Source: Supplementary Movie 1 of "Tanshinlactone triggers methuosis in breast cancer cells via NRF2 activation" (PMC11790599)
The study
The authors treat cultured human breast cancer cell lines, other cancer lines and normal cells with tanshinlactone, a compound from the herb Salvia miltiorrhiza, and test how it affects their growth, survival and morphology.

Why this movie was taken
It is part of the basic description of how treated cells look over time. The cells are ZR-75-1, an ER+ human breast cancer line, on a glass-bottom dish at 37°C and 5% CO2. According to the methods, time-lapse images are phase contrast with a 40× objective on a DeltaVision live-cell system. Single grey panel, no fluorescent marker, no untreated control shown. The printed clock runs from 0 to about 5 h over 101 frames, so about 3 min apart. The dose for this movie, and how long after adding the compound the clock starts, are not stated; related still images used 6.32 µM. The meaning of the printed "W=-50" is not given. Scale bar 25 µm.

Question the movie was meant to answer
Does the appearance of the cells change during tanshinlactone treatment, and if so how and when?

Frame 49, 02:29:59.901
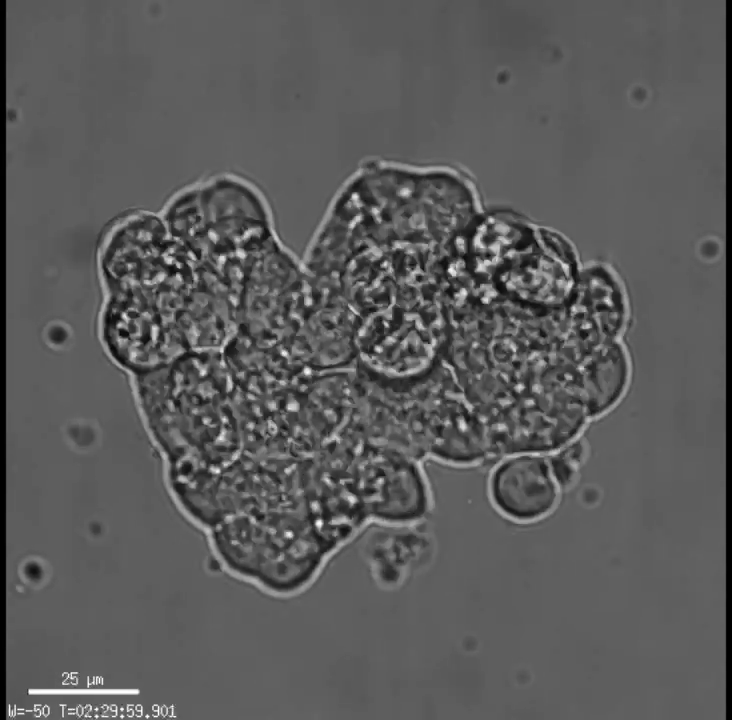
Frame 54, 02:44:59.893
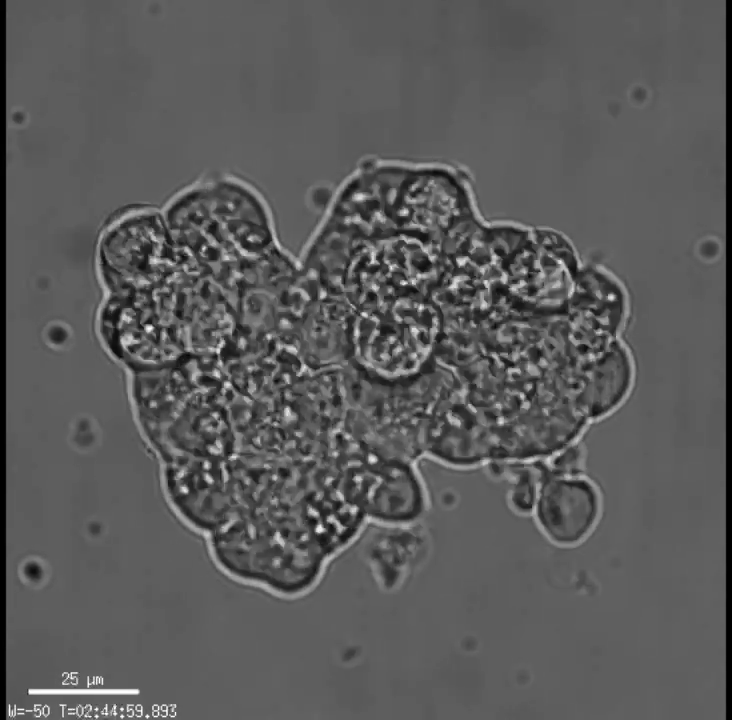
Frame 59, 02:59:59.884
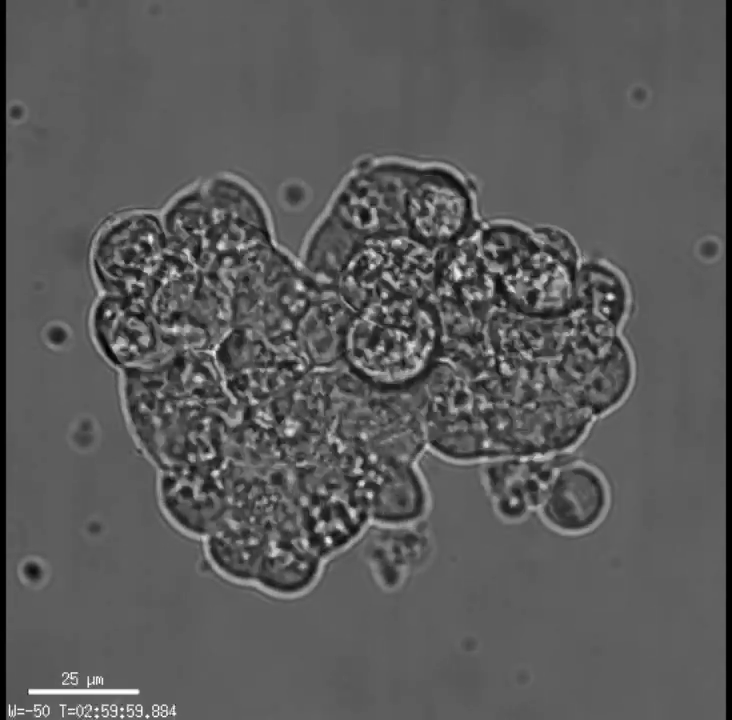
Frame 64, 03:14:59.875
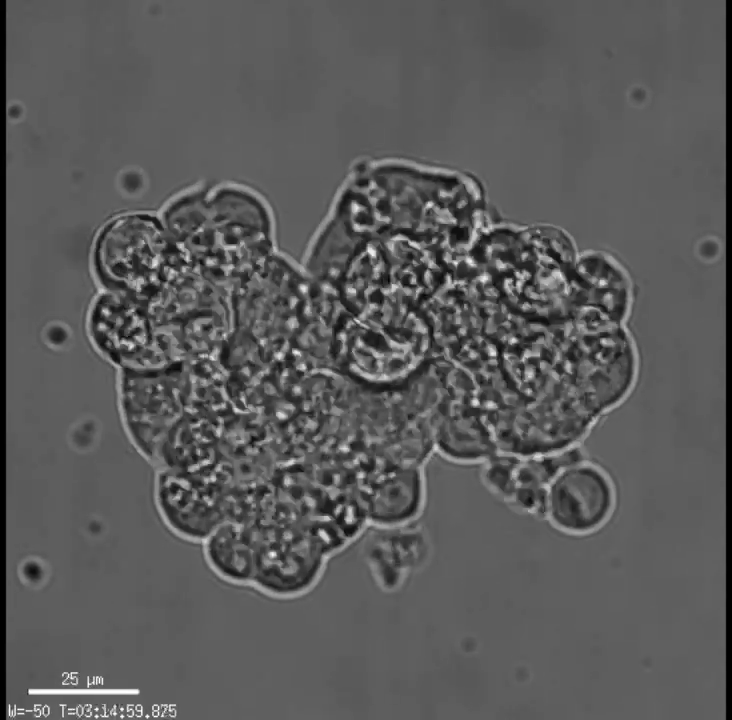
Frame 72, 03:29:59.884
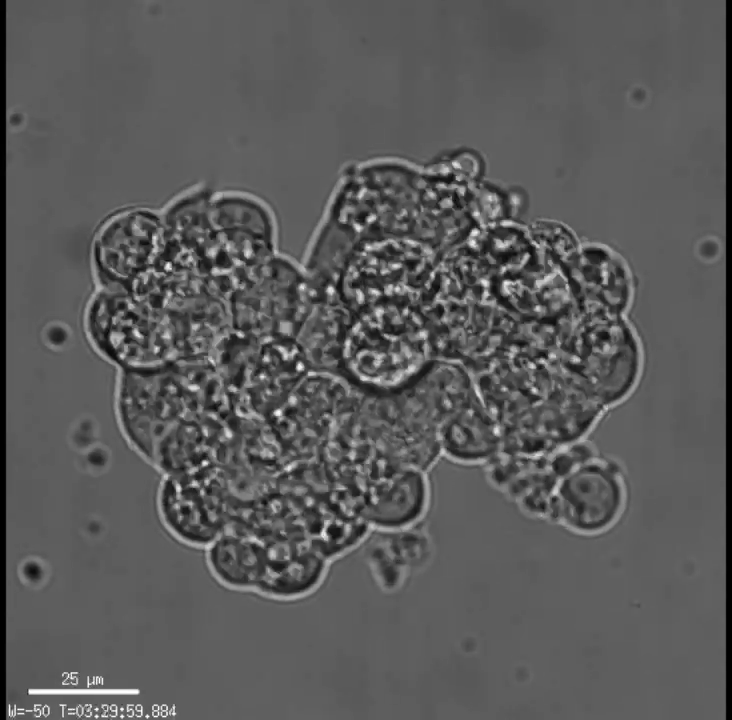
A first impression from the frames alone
A nearly pinched-off piece of cytoplasm becomes granular on its own. Seen: the sphere is almost clear at 2 h 30 min, shows a line across it at about 3 h, a small ring or granule inside around 3 h 30 min to 4 h, and a coarse granular interior by 4 h 15 min to 5 h, while its size and sharp border are kept. Inference: if it is sealed and lacks a nucleus, part of the vesiculation can proceed without nucleus, transcription or connection to the cell, making it a natural cytoplast experiment. Alternatives are organelles entering through a tether, a focus change, membrane infolding (the line), or degradation of the contents.

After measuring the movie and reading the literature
A budded-off cell bleb slowly gains internal texture
One large bleb pushed out of a drug-treated breast cancer clump becomes about 1.4 times coarser inside over roughly two and a half hours, but it was not empty at the start, is never seen to separate from neighbouring small blebs, and nothing shows that it changes by itself.

The proposal that a nearly shed bleb vacuolates on its own is not tested by this movie. Sealing, absence of a nucleus and the identity of the granules are all unlabelled, there is no untreated control, and only one sphere was followed.

What is seen: about 2 h in, the clump pushes out a bleb that rounds by frame 49 to about 15 um across. The file holds about 21 images roughly 15 min apart, each repeated, so 11 images cover the claim. The sphere was not clear at the start; dark and bright material is visible at 45 and 49. Its fine texture rises from 8.5 to 13.1 (rank correlation 0.88; 0.85-0.93 leaving out any image), while copies of one image differ by 0.1-0.2. Across placements the gain is about 1.35-1.42-fold at radii of 15-21 px. It is not uniform: the core rises only 1.24-fold, with correlation as low as 0.14, and the contact half has no significant trend, while the free half goes from 9.0 to 15.4. Raw contrast peaks at 64 and dips at 73.

Simple defocus is unlikely, because blurring the last image enough would have cut rim contrast from 92 to 65.5, yet the early rim is 99. Tumbling, another optical plane or overlapping small blebs remain serious rivals, since successive interiors match poorly after 69. The line at 59-64 edges a dark patch facing those blebs.

Comparison regions are few. One attached lower-left bleb coarsens in 4 of 4 placements; one attached right-margin patch does not; an upper-cluster sphere could not be tracked. One attached bleb is enough to show that isolation is not required for such coarsening, but not that the cause is shared.

My inference, about 60%, is that the bleb carried or still receives vesicles and cytoplasm that then coarsen. Late gain on the free side does not favour simple tether entry, but rotation prevents a decision.

The paper cites the movie for vacuolation and rupture and does not discuss shed blebs in the text read. Figures 2-8 were opened; 2B has unremarked granular bodies beside late cells, and 5B shows that an NRF2 inhibitor reduces vacuoles in whole cells. Nucleus-free large vesicles with endosomes are known as blebbisomes, and methuosis macropinosome fusion has been filmed. What remains new is one unlabelled example. Cytosolic photobleaching, a nuclear label, and treated enucleated cells would decide it.

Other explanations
1) Entry through a tether (about 30%, inside the best account). For: contact never ends, and dark material lies on the contact side at 54-73. Against: no neck resolved; the late gain is on the free half, not the contact half, although rotation could move material.
2) Sealed fragment coarsens from what it carried (about 25%, inside the best account). For: late gain on the free side with sharp rim. Against: sealing not shown, contents already present at 49, core returns near its start.
3) Tumbling, another optical plane or overlap by the small blebs makes most of the apparent change (about 30%). For: poor matching between images, dark patch next to the bleb string, new straight line at 97, non-monotonic raw contrast, weak core trend. Against: trend survives leaving out any image, rim preserved.
4) Degradation or coagulation of dying contents (about 10%). For: nearby lobes break down by 93-97. Against: the rim does not fade as in the pale ghost circles beside other lobes (by eye).
5) Pure whole-sphere defocus or compression (about 2%): contradicted by rim test and held-frame noise.
6) A small nucleated cell (about 5%, overlaps the others): no nucleus is recognisable, but none can be excluded; outgrowth at 40-49 speaks for a bleb.

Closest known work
NEAREST: PMC11906356 (opened, passages), blebbisomes: released nucleus-free vesicles up to 20 um with endosomes, mitochondria and ER, able to take up smaller vesicles. Same: size, and membrane traffic without a nucleus. Differs: shown with labels, actively blebbing, no drug or progressive vacuolation. LEFT AS NEW: only a single unlabelled bleb that coarsens during tanshinlactone treatment.
PMC3118192 (opened, passages): MIPP methuosis filmed; macropinosomes form and fuse within 13-80 min in whole cells; no shed bleb in passages read.
PMC4329815 (opened, passages): methuosis review; nothing on enucleated cells in passages returned.
PMC6391022 (opened, passages): cytoplasm flows into forming blebs (zebrafish germ cells), supporting inherited contents.
PMC5520731 (opened, passages): ER-type vacuolation needing protein synthesis; different process.
PMC10753850 (opened, passages): blebs can detach as large vesicles.
PMC7500557, PMC12341899 (not opened, search openings only): enucleated cells, no drug vacuolation mentioned.

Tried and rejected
Whole-sphere defocus and compression noise rejected as sole causes. Circle fit at 45/46 locked on the cell. Free-arc radius too unstable for a size claim. Upper-cluster sphere: by eye it seems to fill; a small hand-placed region fell from 17.1 to 14.9, but the later fit jumped between bodies, so my earlier 'no rise' is withdrawn as untested. Lower-left bleb: an earlier doubling (13.5 to 28.1) used a moving region; fixed regions give a smaller rise. Right-margin patch: no consistent trend. Contact-side-first filling: not supported late, undecidable because of rotation. Ten searches found no direct match.

